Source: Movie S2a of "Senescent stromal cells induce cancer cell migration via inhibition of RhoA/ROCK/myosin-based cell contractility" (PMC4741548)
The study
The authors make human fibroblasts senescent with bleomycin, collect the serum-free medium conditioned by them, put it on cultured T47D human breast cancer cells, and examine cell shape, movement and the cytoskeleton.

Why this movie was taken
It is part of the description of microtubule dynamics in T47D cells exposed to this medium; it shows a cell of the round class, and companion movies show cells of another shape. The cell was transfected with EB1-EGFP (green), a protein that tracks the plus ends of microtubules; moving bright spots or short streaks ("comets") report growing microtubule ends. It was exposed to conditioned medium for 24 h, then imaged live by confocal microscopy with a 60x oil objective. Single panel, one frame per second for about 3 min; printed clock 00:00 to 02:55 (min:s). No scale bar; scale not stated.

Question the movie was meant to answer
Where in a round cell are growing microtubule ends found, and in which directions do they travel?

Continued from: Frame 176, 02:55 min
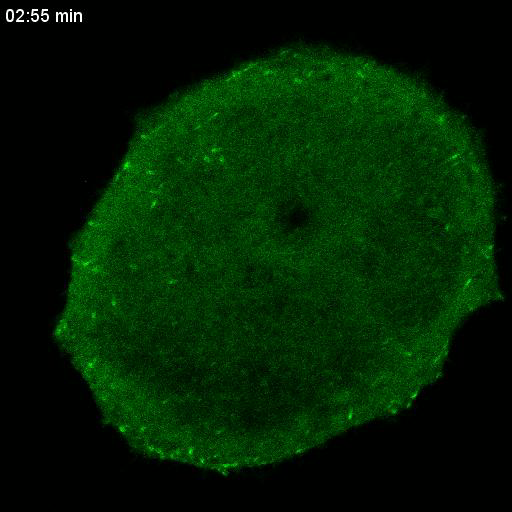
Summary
This T47D cell keeps its microtubule network turning over inside an outline that barely changes from 00:00 to 02:55. EB1-EGFP binds newly added tubulin at plus ends, so each moving comet reports growth. A comet's loss means either that growth stopped or that the end left the optical section.

Growing ends are sparse in the interior and roughly ten times denser near the cortex, although diffuse EB1 is nearly as bright inside. Interior ends mostly grow outward, and a few persist for 40 s or more: one crosses the lower interior from 00:18 to about 01:15, and another runs left from 01:05 to 01:55. Ends leave opposite sides of the central region by 02:01. A few grow inward: one from 00:04 to 00:22, and a slow one that enters and crosses the central region from about 00:34.

Near the cortex, ends stop in view, linger, or run along the edge, and advance about a quarter to a third more slowly than in the interior. One nears the margin by 01:33, then bends and continues just inside it through 01:49, perhaps redirected by cortical resistance or existing microtubules. Rim comets travel both ways, separating at 00:58 and approaching at 02:16. Opposing ends can probably pass (01:03, 01:40). Outward growth thus keeps supplying ends to the periphery without visible protrusion.

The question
Growing ends occur throughout this section but concentrate in the peripheral cytoplasm and at the cortex (00:00, 00:36, 01:05, 02:01, 02:55). About three quarters of moving interior ends travel outward and very few inward; the rest run sideways. At the rim, many run nearly parallel to the edge, about equally in both senses (00:07, 00:58, 02:16), while others arrive obliquely or nearly straight (00:17, 01:05).

The movie answers clearly for location in this section and for the outward bias inside it, less well for individual rim ends, which are crowded and hard to follow. It shows no organising centre, but cannot exclude one outside the section. One cell without a control cannot show that the conditioned medium causes this pattern.

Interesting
1. Successive ends occasionally follow nearly the same line (01:05 to 01:10, below the centre by 01:20, 02:50). Microtubules may grow along existing ones, as bundles. Confidence is low, because other pairs that seemed to share a path lie side by side, run in opposite directions (01:28) or cross at an angle (02:16). Imaging EB1 together with labelled tubulin would test it.

2. Interior paths radiate loosely from the central region, but most become visible well away from it, and no nucleus is evident, so the section may lie near the cell's lower or upper surface. Either a hidden centrosome or non-centrosomal anchoring fits; in 3T3 fibroblasts, about half the cells lacked an active centrosome yet showed the same growth pattern (PMC6698575). Confidence is low. Fast volumetric imaging with centrosome, Golgi and CAMSAP markers, plus tracking of regrowth after nocodazole washout, would separate these.

3. Small points on the margin stay bright nearly throughout, notably at the left and beside the concave edge (00:00, 00:36, 02:55), while moving EB1 comets recur near them. The steady signal itself is more likely thick or folded membrane than growing ends, but the points could be adhesions, which in other cells attract growing microtubules (PMC5476826). Confidence is low. Co-imaging paxillin and a membrane marker would test this; reducing CLASP or ACF7 would then show whether capture depends on them.

